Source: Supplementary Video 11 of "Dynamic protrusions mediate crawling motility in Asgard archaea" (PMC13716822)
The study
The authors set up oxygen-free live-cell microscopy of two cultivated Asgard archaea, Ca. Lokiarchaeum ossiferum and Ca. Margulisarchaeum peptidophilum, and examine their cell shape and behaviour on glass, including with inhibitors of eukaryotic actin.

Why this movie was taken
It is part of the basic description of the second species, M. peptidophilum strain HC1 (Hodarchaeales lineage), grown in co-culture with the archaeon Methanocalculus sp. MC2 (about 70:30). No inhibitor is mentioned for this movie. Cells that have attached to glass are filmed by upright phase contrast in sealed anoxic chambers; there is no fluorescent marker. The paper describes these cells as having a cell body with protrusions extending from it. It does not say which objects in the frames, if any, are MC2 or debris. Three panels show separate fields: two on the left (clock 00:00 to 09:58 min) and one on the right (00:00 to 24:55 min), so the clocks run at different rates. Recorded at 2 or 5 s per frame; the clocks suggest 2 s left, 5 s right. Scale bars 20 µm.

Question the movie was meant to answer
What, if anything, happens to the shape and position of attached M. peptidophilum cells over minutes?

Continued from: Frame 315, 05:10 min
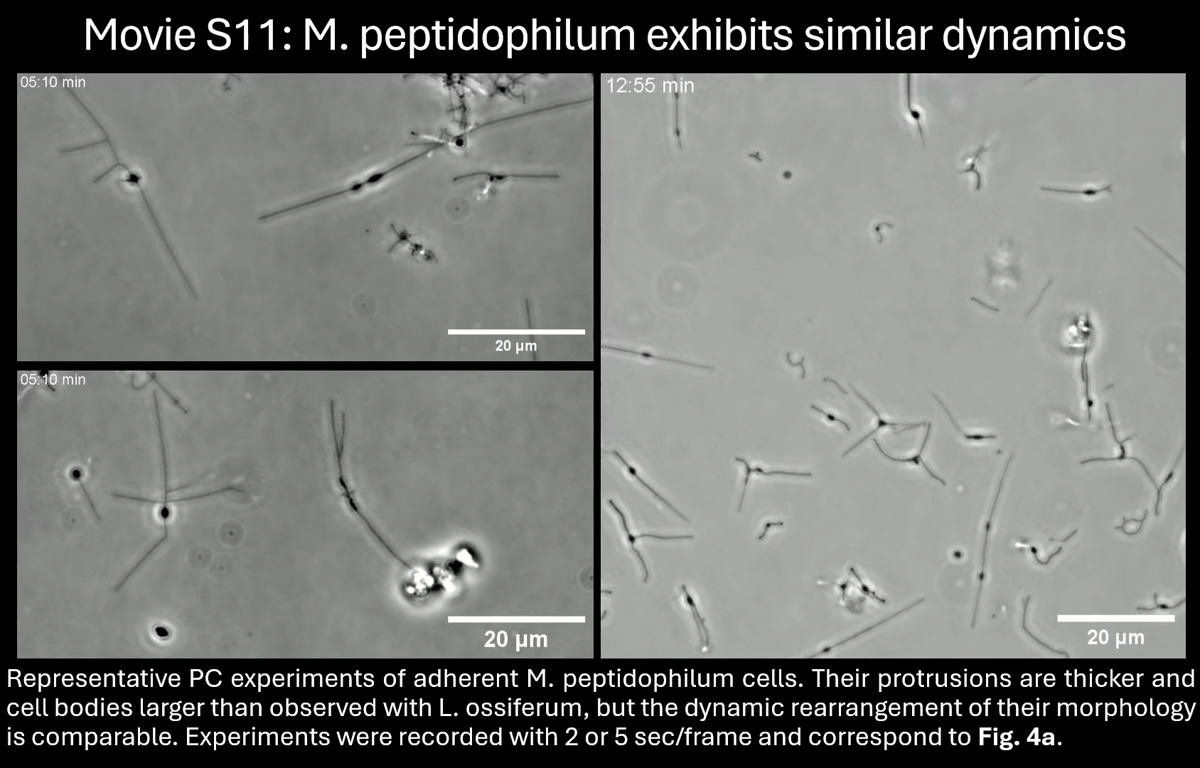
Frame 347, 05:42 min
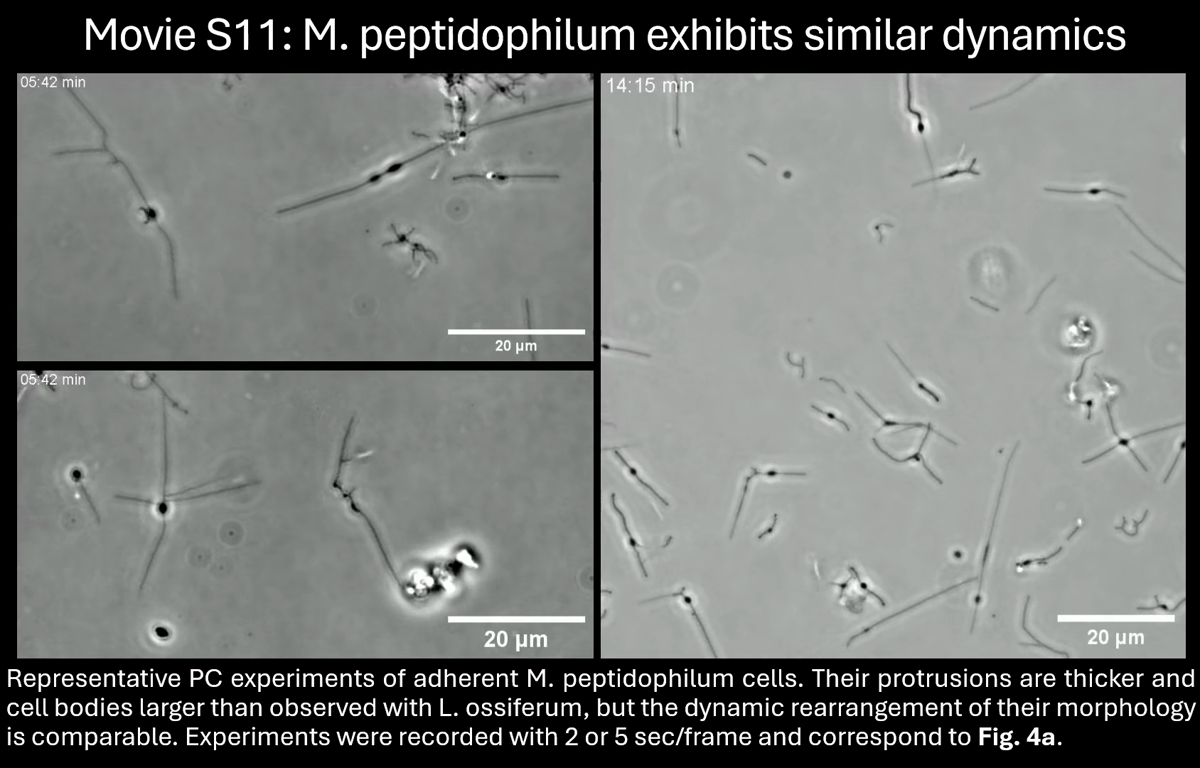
Several cells now move their contents and arm tips together, so whole-cell displacement joins the separate steps seen earlier. In the right field (80 s), the central bent cell pulls in its side arm and shifts its body about 12 µm along its long arm, whose tip advances a similar distance (roughly 0.15 µm/s). A straight cell at the lower edge advances its front about 9 µm until it meets or overlaps the vertical cell. Elsewhere, one cell's side arm shortens from about 10 to 8 µm and then drops out of focus within 5 s, leaving only its outer end clearly visible, which points to lifting more than disassembly. Another cell keeps a newly grown side arm. Front growth coupled to rear withdrawal would explain the travel, perhaps through actin turnover and selective adhesion.

In the upper left field (32 s), a body slides about 6 µm into its long arm, which ends visibly bent. Local compression or released adhesion could bend it, so these stiff arms can flex. The long thread's tip and two swellings withdraw together by about 3 µm. Below, the radiating cell's body stays anchored while its neighbour's narrow fork opens, mostly in the last 10 s, and one arm lifts out of focus.

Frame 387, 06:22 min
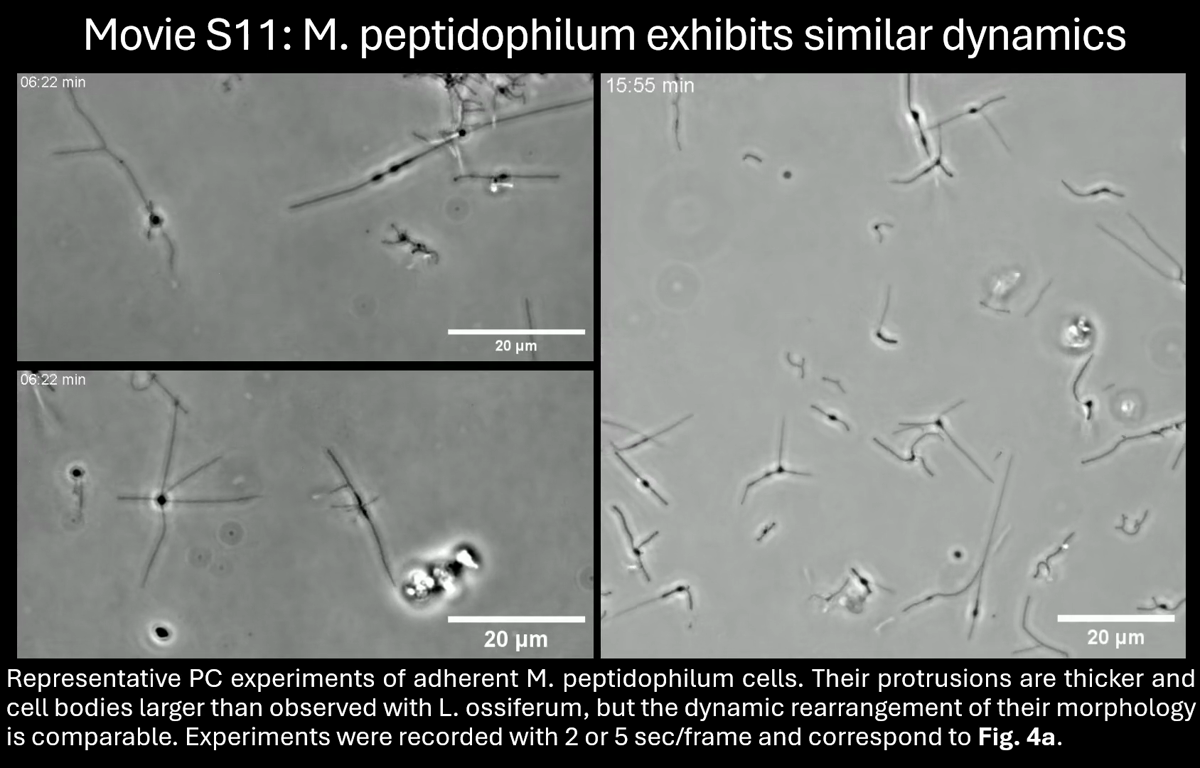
The cells now reshape their arms by flexing and swinging them as well as by changing their length. In the upper left field (40 s), the bent arm straightens within about 12 s, then bends again as its tip lifts out of focus, while its body moves little. Reversible bending suggests an elastic scaffold released from the glass, though active bending remains possible. The long thread's tip withdraws about 2 µm with its swellings shifting 1–2 µm the same way, and its rear swelling begins to split.

In the lower left field, the radiating cell's body creeps about 1 µm as two arms fan apart. Its kinked neighbour snaps straight within about 15 s, and its lifted side arm switches sides, probably by swinging above the glass.

In the right field (100 s), a central spindle moves its body about 11 µm to where its arm tip had been. The bent cell adds an upright arm of about 9 µm. The four-armed cell does the opposite: it folds in its upper arm, loses a second side arm, and ends as one bent thread as its contents move along another arm, all while it stays on the glass. The diagonal cell's front advances and turns alongside the vertical cell's arm, so contact may guide it.

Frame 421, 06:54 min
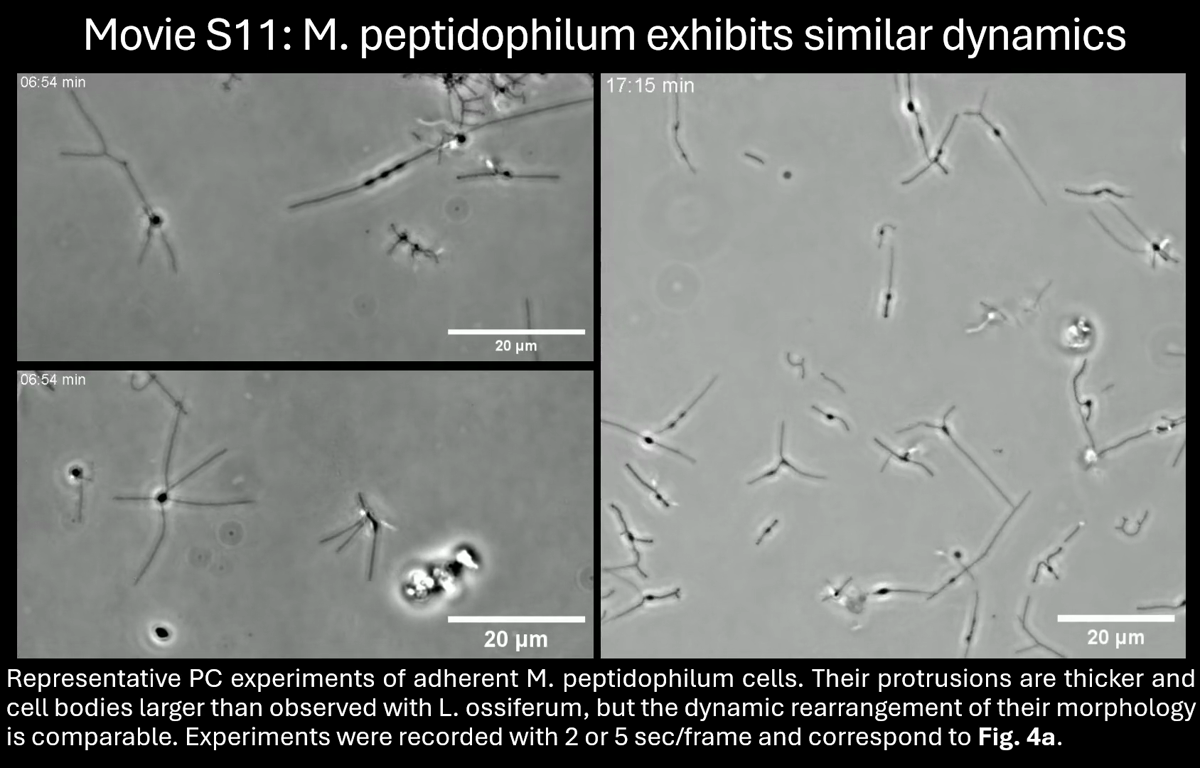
The cells show two contrasting kinds of remodelling here: abrupt folding and gradual extension followed by filling. In the lower left field, the radiating cell keeps its anchored layout, while its neighbour shortens from about 22 to 18 µm but stays a straight spindle until 06:42. By 06:48 it has folded into a compact body with arms fanned to one side, its span down to about 13 µm. The upper arm bends over, while the lower arm swings aside almost unshortened, and parts lift out of focus. Lost adhesion with inward folding explains such speed better than filament disassembly.

In the right field (80 s), an arm near the left edge lengthens first. A body then moves in along it, about 8 µm in 30 s, while its tip nearly stalls, so extend-then-fill recurs. The central bent cell's long arm grows about 5 µm and meets a neighbour's arm; contact alone does not show fusion.

In the upper left field, the long thread's two swellings become clearly three beside a stationary tip, so packet coalescence is reversible. Transport or membrane tension could redistribute them.

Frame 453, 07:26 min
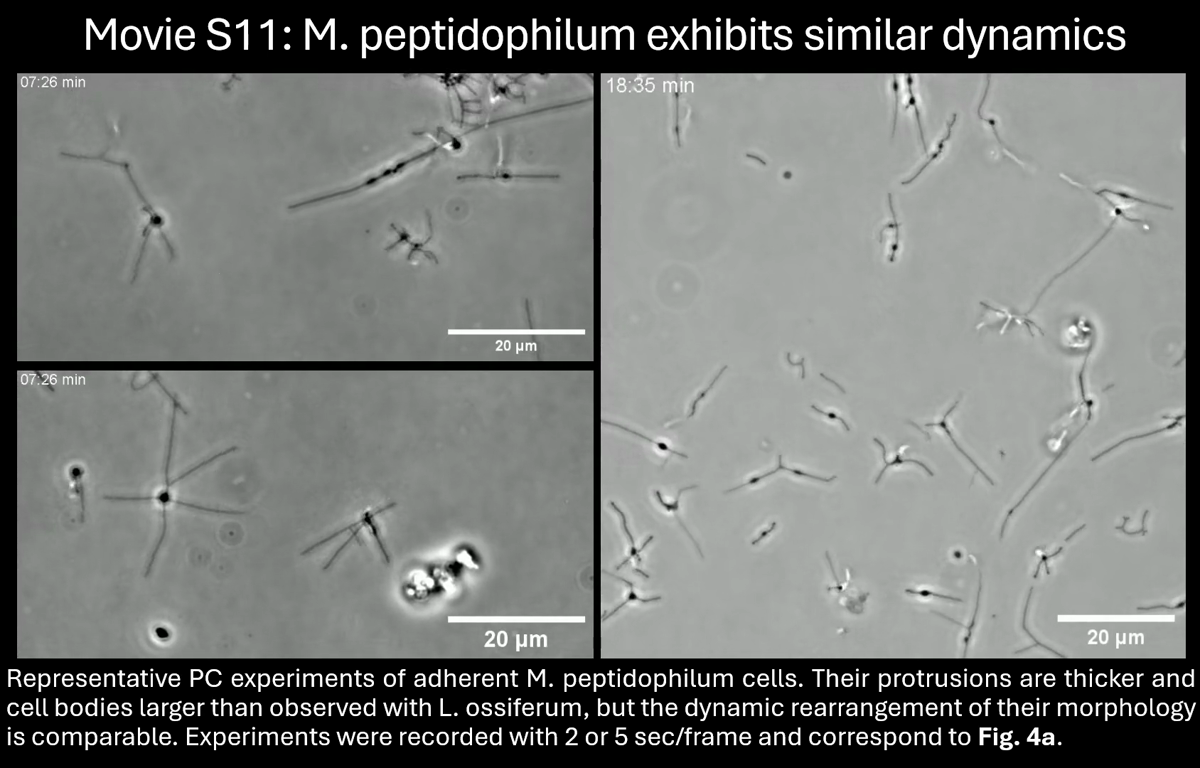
The cells make and break arm contacts within about a minute, so touching does not commit them to stable fusion. In the right field (80 s), the long diagonal arm separates from the straight cell below it between 17:25 and 17:45. Its rear then withdraws as its front advances about 9 µm. The central bent cell's arm, which had met this diagonal arm, shortens by roughly 5 µm, so that contact also ends.

Near the upper right, a cell shifts its body about 9 µm in roughly 40 s, then holds it still. It swings a long arm toward a partly lifted branched cell and lengthens it from about 11 to 14 µm. By 18:25 the tip touches one of the thin segments that the many-armed cell left unmoved near its old junction, and the two line up as a continuous thread of about 22 µm. One-sided growth onto a resting segment therefore explains the rapid bridging. Phase contrast cannot show whether the contact is overlap, adhesion or shared membrane, or whether the branched cell is joined to the segment.

The three-armed cell loses its upright arm as a swelling moves into another arm. In the left fields, the radiating cell and the long thread's tip stay anchored, while one branch of a forked arm lifts off the glass.

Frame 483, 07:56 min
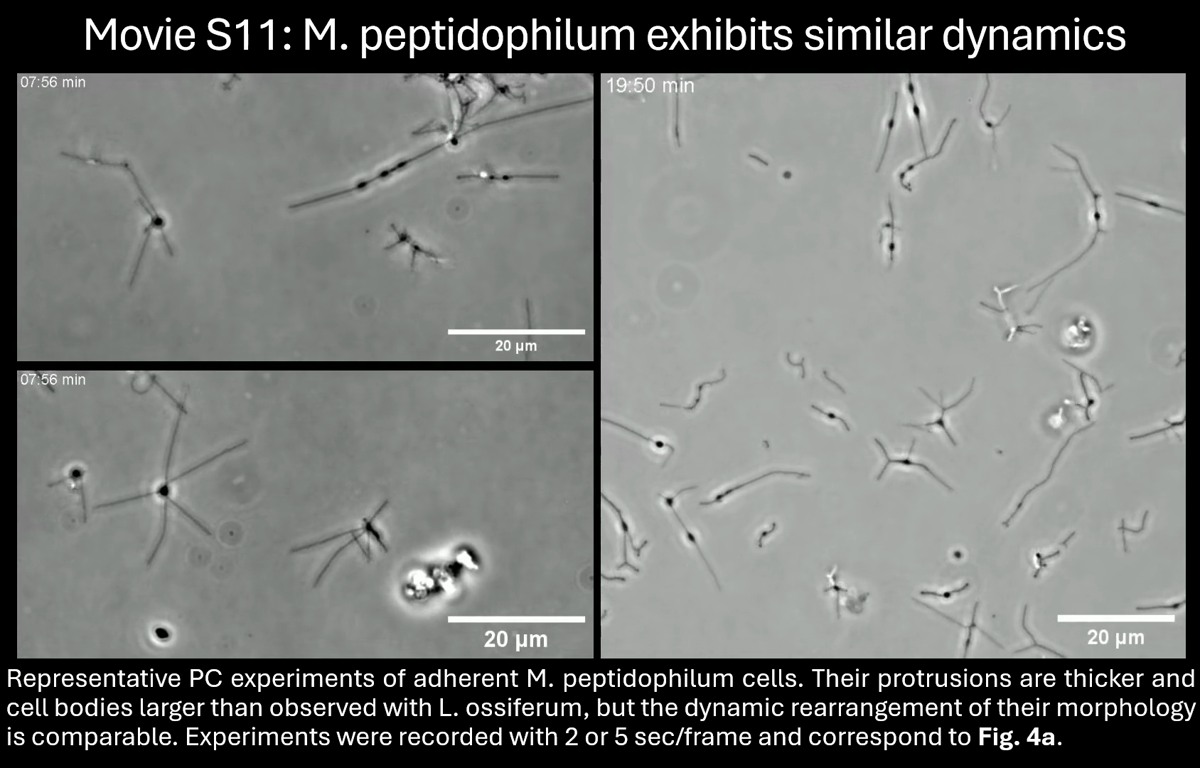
The cells now undo the apparent bridge and reassign length among their arms. In the right field (75 s), the upper-right cell's arm tip runs about 5 µm past the end of the resting segment toward the branched cell, so the thread opens into a fork while the segment itself does not move. Growing past the contact favours overlap or weak adhesion over stable fusion, but a fine membrane link cannot be excluded. Meanwhile its lifted upper arm settles onto the glass within 10 s, its body shifts about 4 µm, and the straight cell that overlapped it slides clear.

The central three-armed cell withdraws its lower arm by about 8 µm in 40 s as its upper arm lengthens by roughly 4 µm, as though the arms share limited membrane or cytoskeletal subunits. Near the left edge, a swelling moves into a long arm as its tip advances about 6 µm, while a second body stays behind.

In the lower left field, the radiating cell's body shifts about 1 µm while one arm bends, then swings downward, probably after its outer part loses adhesion.

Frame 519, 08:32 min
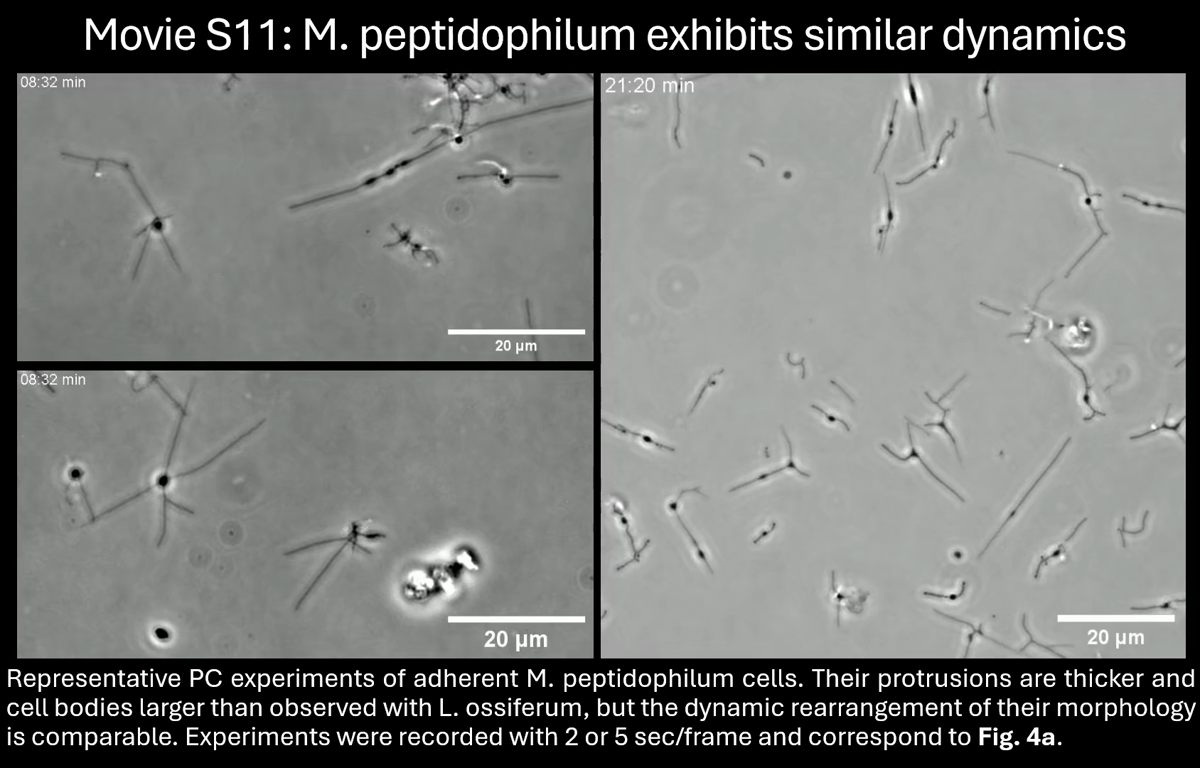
The cells now move contents to a site and then branch there, the reverse of extend-then-fill. In the right field (90 s), the swellings of the former three-armed cell, now a long bent thread left of centre, travel about 13 µm toward its bend, mostly in the first 45–60 s. A side arm then lengthens to about 6 µm as the rear shortens. Arriving cytoplasm, membrane or filament subunits could feed that growth, though a small fork appeared near the tip earlier. A central forked cell folds its fork into a spindle by 20:35, and its short upright arm shrinks, then regrows to about 5 µm. Near the left edge, a body draws back about 5 µm from an arm tip that hardly moves, then partly returns.

The upper-right cell's lower arm tip withdraws about 6 µm, parting from the resting segment, as a side branch of its upper arm gains about 8 µm, again suggesting a shared budget. The curved thread below loses its neighbour's contact and straightens.

In the lower left field, the radiating cell's body creeps about 1.5 µm while one arm lengthens, another shortens, and a third swings into contact with a neighbour's arm.

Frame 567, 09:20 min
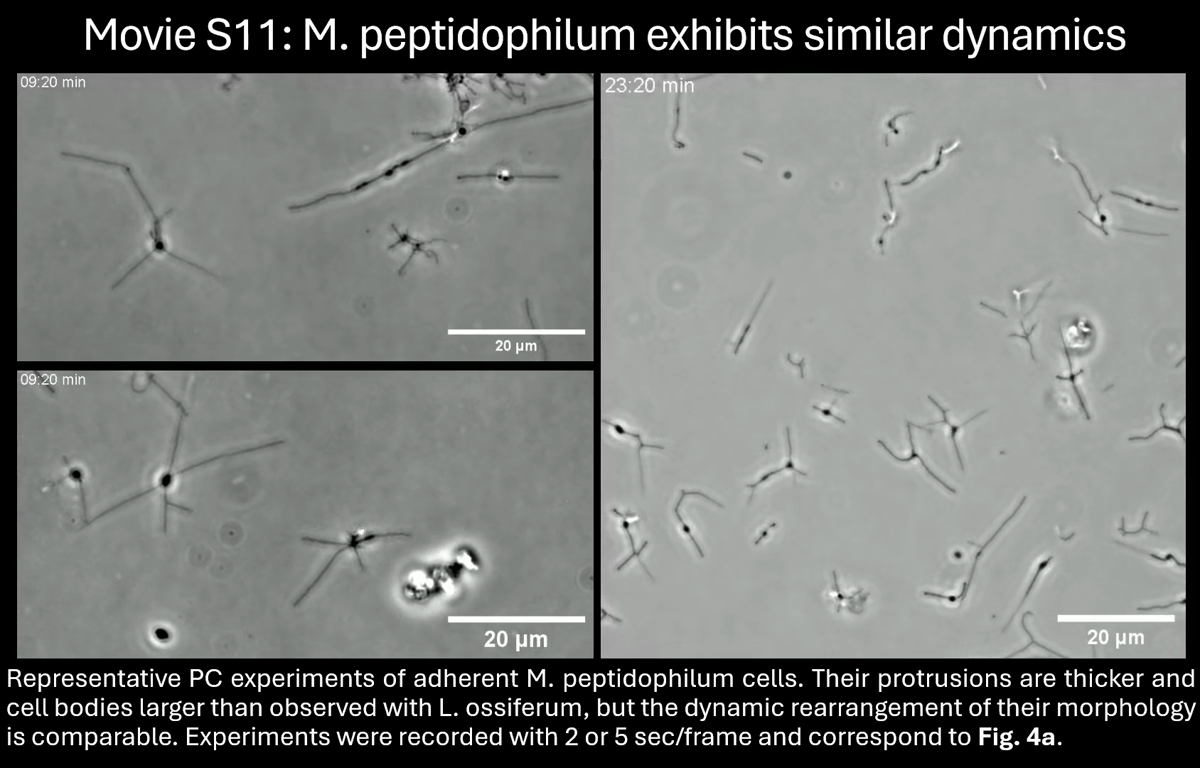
The cells now couple fresh branching to contents leaving, so the arrival of cytoplasm I linked to branching last time is not a general trigger. In the right field (120 s), the left-edge cell's body moves about 4 µm forward, then reverses roughly 8 µm between 22:00 and 22:40. A side arm of about 7 µm grows from the stretch it vacates, perhaps from membrane or filament subunits left behind. Nearby, a spindle sends an arm ahead, about 7 µm beyond its body by 22:05, then brings the body some 11 µm along it (roughly 0.12 µm/s) while the tip keeps advancing. The long diagonal cell withdraws its rear while its front reaches a small neighbour.

In the upper left field (48 s), one cell's lifted arm settles toward the glass, lifts again and ends foreshortened above its body, probably pointing away from the glass. Another cell moves its body about 3 µm as its forked arms splay, so spreading can accompany displacement.

In the lower left field, the radiating cell's body remains anchored as a long arm swings. Its compact neighbour extends an arm a few micrometres, re-spreading after its earlier folding, which was therefore reversible.

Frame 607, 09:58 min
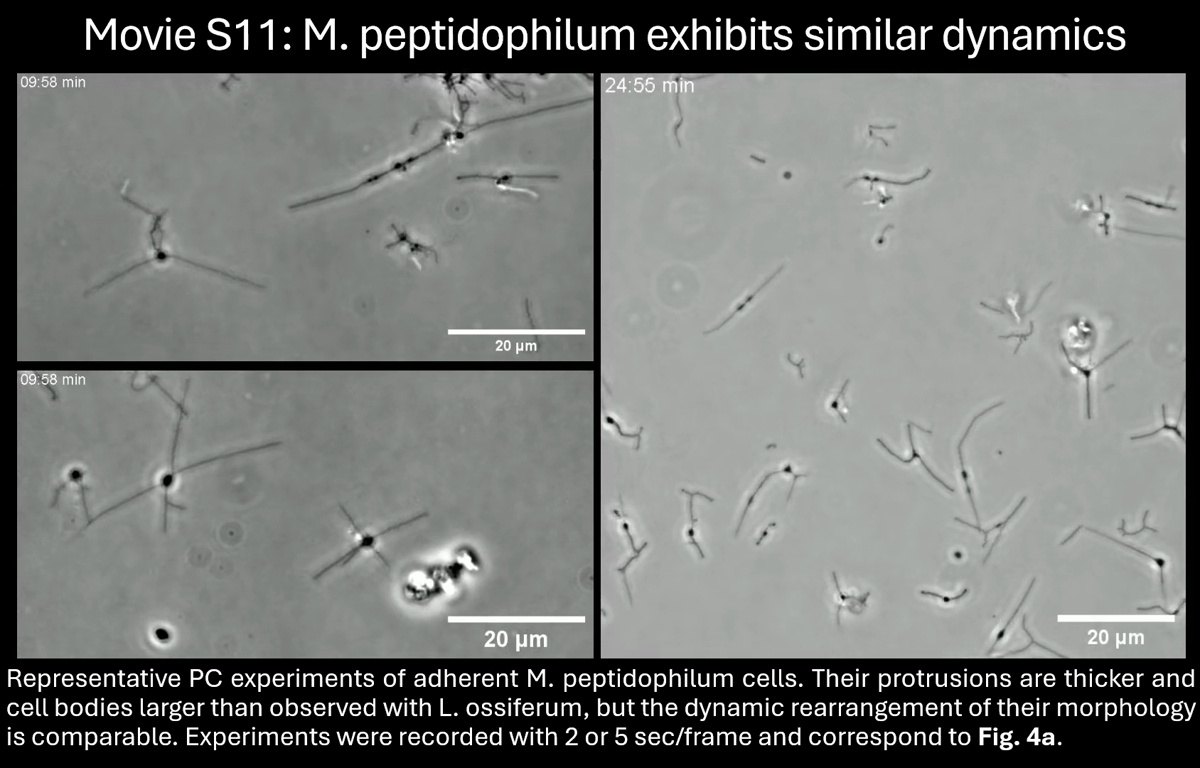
The cells are still remodelling as the recording ends. In the upper left field (38 s), the forked cell's bent arm straightens, then buckles between about 09:46 and 09:58 as its tip lifts, while its two lower arms lengthen by roughly 3 and 6 µm and its body moves under 2 µm. Lost adhesion or compression could buckle the arm, and its slack membrane might supply the growing ones. The long thread's front swelling runs back about 3 µm from a stationary tip.

In the lower left field, the re-spreading cell fans into a cross as its body shifts about 2 µm, whereas the radiating cell stays anchored.

In the right field (95 s), the diagonal cell extends a side arm and, as that arm grows to about 10 µm, loses its link to its small neighbour by 23:50, so this contact was reversible too. A second side arm follows. A body nearby slides about 14 µm along its own thread, whose rear end retreats only about 5 µm. A cell at the right edge extends an arm roughly 9 µm with its body nearly still.

So attached cells do change both shape and position within minutes, each on its own schedule. Actin turnover remains a plausible driver, but one this movie does not test.

